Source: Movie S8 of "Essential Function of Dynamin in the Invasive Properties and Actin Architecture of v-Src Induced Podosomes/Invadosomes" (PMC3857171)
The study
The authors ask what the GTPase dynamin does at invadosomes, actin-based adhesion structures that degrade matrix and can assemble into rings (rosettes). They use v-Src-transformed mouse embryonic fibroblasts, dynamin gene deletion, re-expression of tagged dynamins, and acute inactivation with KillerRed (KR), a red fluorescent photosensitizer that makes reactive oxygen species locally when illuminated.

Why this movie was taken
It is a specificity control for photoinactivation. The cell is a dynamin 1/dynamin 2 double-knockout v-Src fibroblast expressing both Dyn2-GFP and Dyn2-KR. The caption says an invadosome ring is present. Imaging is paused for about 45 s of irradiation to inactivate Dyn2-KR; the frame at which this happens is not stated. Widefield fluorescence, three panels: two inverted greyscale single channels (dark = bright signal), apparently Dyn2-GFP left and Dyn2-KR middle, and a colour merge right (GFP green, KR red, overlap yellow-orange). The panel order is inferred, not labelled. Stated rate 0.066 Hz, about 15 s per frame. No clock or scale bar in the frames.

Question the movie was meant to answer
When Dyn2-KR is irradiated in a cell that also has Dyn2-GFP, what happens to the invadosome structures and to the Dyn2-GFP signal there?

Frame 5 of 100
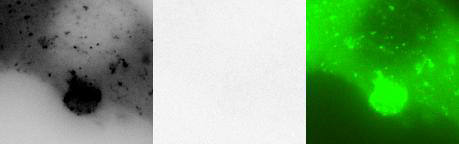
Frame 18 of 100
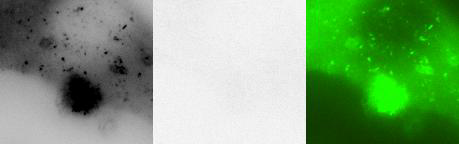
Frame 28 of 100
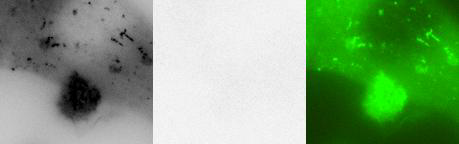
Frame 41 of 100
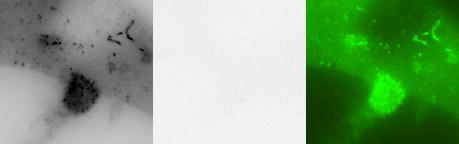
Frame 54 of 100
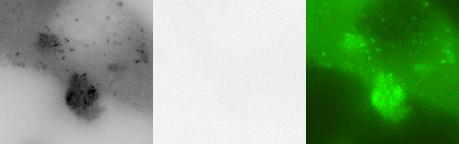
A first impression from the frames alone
Long, branching dynamin lines appear minutes after irradiation, bend, then break into beads. Frames: short rods at 17-20 become branched lines by 26-34 and a clear Y at 37-41. The Y bends at 43-46, shortens to a rod by 49 and is scattered puncta by 51. Nothing of this length is seen in frames 1-4, and later lines (80-100) are much shorter. Knowledge: dynamin coats and cuts membrane tubules, and impaired GTPase cycling can lengthen them. Inference: damaged Dyn2-KR subunits in mixed collars may have delayed scission until intact Dyn2-GFP replaced them, giving a transient, sublethal effect that the invadosome readout would miss. Alternatives are a normal tubular endosome or puncta on cytoskeletal tracks. The weak pre-irradiation display could also have hidden earlier lines.

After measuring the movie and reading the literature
Branching dynamin lines grow, bend and break up
In the one irradiated cell filmed, the membrane-cutting protein dynamin forms one small branched line that grows, comes apart at its fork and breaks into dots over about eight minutes; it looks like a dynamin-coated membrane tube, but whether irradiation caused it could not be tested.

What cannot be settled comes first. The cause needs irradiated Dyn2-GFP-only cells and a long baseline, and the identity needs a membrane marker. None exists here. This is 1 branched event in 1 cell.

The event itself is real. Beside the pale, presumed nuclear zone, puncta give way to short rods at frames 17-22, then to a branched figure. Objects of at least 12 px occur there in 0 of 4 frames before irradiation, 0 of the next 14, 33 of 34 in frames 19-52, 0 of 38 in 53-90 and 9 of 10 in 91-100; those of 20 px or more only in 19-52. The maximum, 31 px at frame 38, is about 2.8 um by the bar of Fig 5E. A tip extends at about 0.02 um/s, the left branch separates at the fork by 41, the rest bends, a neighbouring rod beads, and dots remain at 50-51. The lines are about as narrow as single puncta.

The display is rescaled at irradiation. Lines pasted into frames 1-4 at the measured gain were recovered, but at a gain of 0.20 only marginally. They were therefore probably absent beforehand, over one minute only. Since they are also absent for over three minutes afterwards, that blank minute says little.

Inference: this looks like a dynamin-coated membrane tubule coming apart. Puncta aligned on cytoskeleton remain possible. Dynamin 2 sits on BIN1 tubules and slows their growth to 0.01 um/s (the nearest paper), and dynasore leaves endosomal tubules uncut. Yet other tubules need dynamin to form at all, so less dynamin does not simply mean longer tubules.

Damaged Dyn2-KR delaying scission is not excluded: the long lines occur only after irradiation. Against it are the delay and a shorter forked line at frames 93-100, about 22 minutes later, though that line is a weaker repeat.

The other movies do not decide it. None of 5 shows a comparable line, but an injected line was recovered in only 5 of 10 frames of S2, 1 of 2 of S9 and could not be tested in S10; S6 loses its Dyn2 display after irradiation.

The paper uses this cell to say that invadosomes and Dyn2-GFP there persist. Fig 5E skips the interval, and Fig S4 counts only invadosome disorganisation; Figs 1, 4 and 6 show no such line. What is new is one unreported sighting of a known kind of structure. The authors' conclusion about invadosomes is untouched; whether the control is silent for membrane traffic is open.

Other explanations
1. Damaged Dyn2-KR in mixed collars delays scission (first reader), about 13%. For: the only lines of 20 px or more come after irradiation (16 of 34 frames, 0 elsewhere); acute dynamin inhibition leaves tubules uncut. Against: 0 of 14 frames just after irradiation, when damage should be greatest; a single event; a short line returns late; blocking dynamin can instead prevent tubules. Not excluded; the Dyn2-GFP-only irradiation control is missing.
2. Light or ROS membrane stress evokes tubules without poisoned collars, about 10%. For: endophilin-A2 tubular endocytosis in membrane repair (abstract only). Against: nothing specific. Irradiated Dyn2-pTRFP cells in Fig 6B show dots, not visible lines, at figure resolution, which is weak.
3. Puncta aligned on actin or microtubules, about 15%. For: dynamin is at actin structures in this study; the bead row of frames 37-42. Against: continuous arms, tip growth, separation at a node. Untested without a marker.
4. Display or focus artefact, about 2%. Development occurs over frames 17-51 after the one rescaling, and injection recovers lines at the measured gain; marginal at gain 0.20.

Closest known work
Nearest: PMC7949082 (opened): dynamin 2 recruited to BIN1-induced membrane tubules in live C2C12 cells, slowing growth and shrinkage to about 0.01 um/s. Same: dynamin 2-bearing tubules changing over minutes, confirmed there with a membrane dye. Differs: BIN1 overexpression in myoblasts, no photoinactivation.
PMC3091875 (opened): dynasore blocks fission of early-endosome tubules. Same: acute dynamin inhibition, uncut tubules. Differs: drug, cargo labels.
PMC5537229 (opened): W13/PI(4,5)P2 tubules need dynamin to form; points the other way from delayed scission.
PMC5663480 (opened): excess endophilin prolongs Dyn2-GFP foci from 13 s to over 100 s. Differs: foci, not lines.
PMC7725609 (abstract only): endophilin-A2 tubular endocytosis in membrane repair.
Left as new: one unreported sighting of such a line in a v-Src dynamin-knockout fibroblast re-expressing dynamin, after Dyn2-KR irradiation. No paper on dynamin photoinactivation followed by tubules was found in two searches.

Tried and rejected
Dim display hiding such lines: rejected at the measured gain, though detection is marginal at 0.20. Noise or focus flash: rejected. Whole-field counts of elongated objects in this movie: unreliable because of patch texture. All-frame search of S2, S9 and S10 outside the ring: run, but the positive control failed or was untestable in about half or more of the cases, so it is not used as a negative. S6 as an irradiated Dyn2 control: display nearly empty after frame 7. Searches for light inactivation of dynamin with tubules: no match.

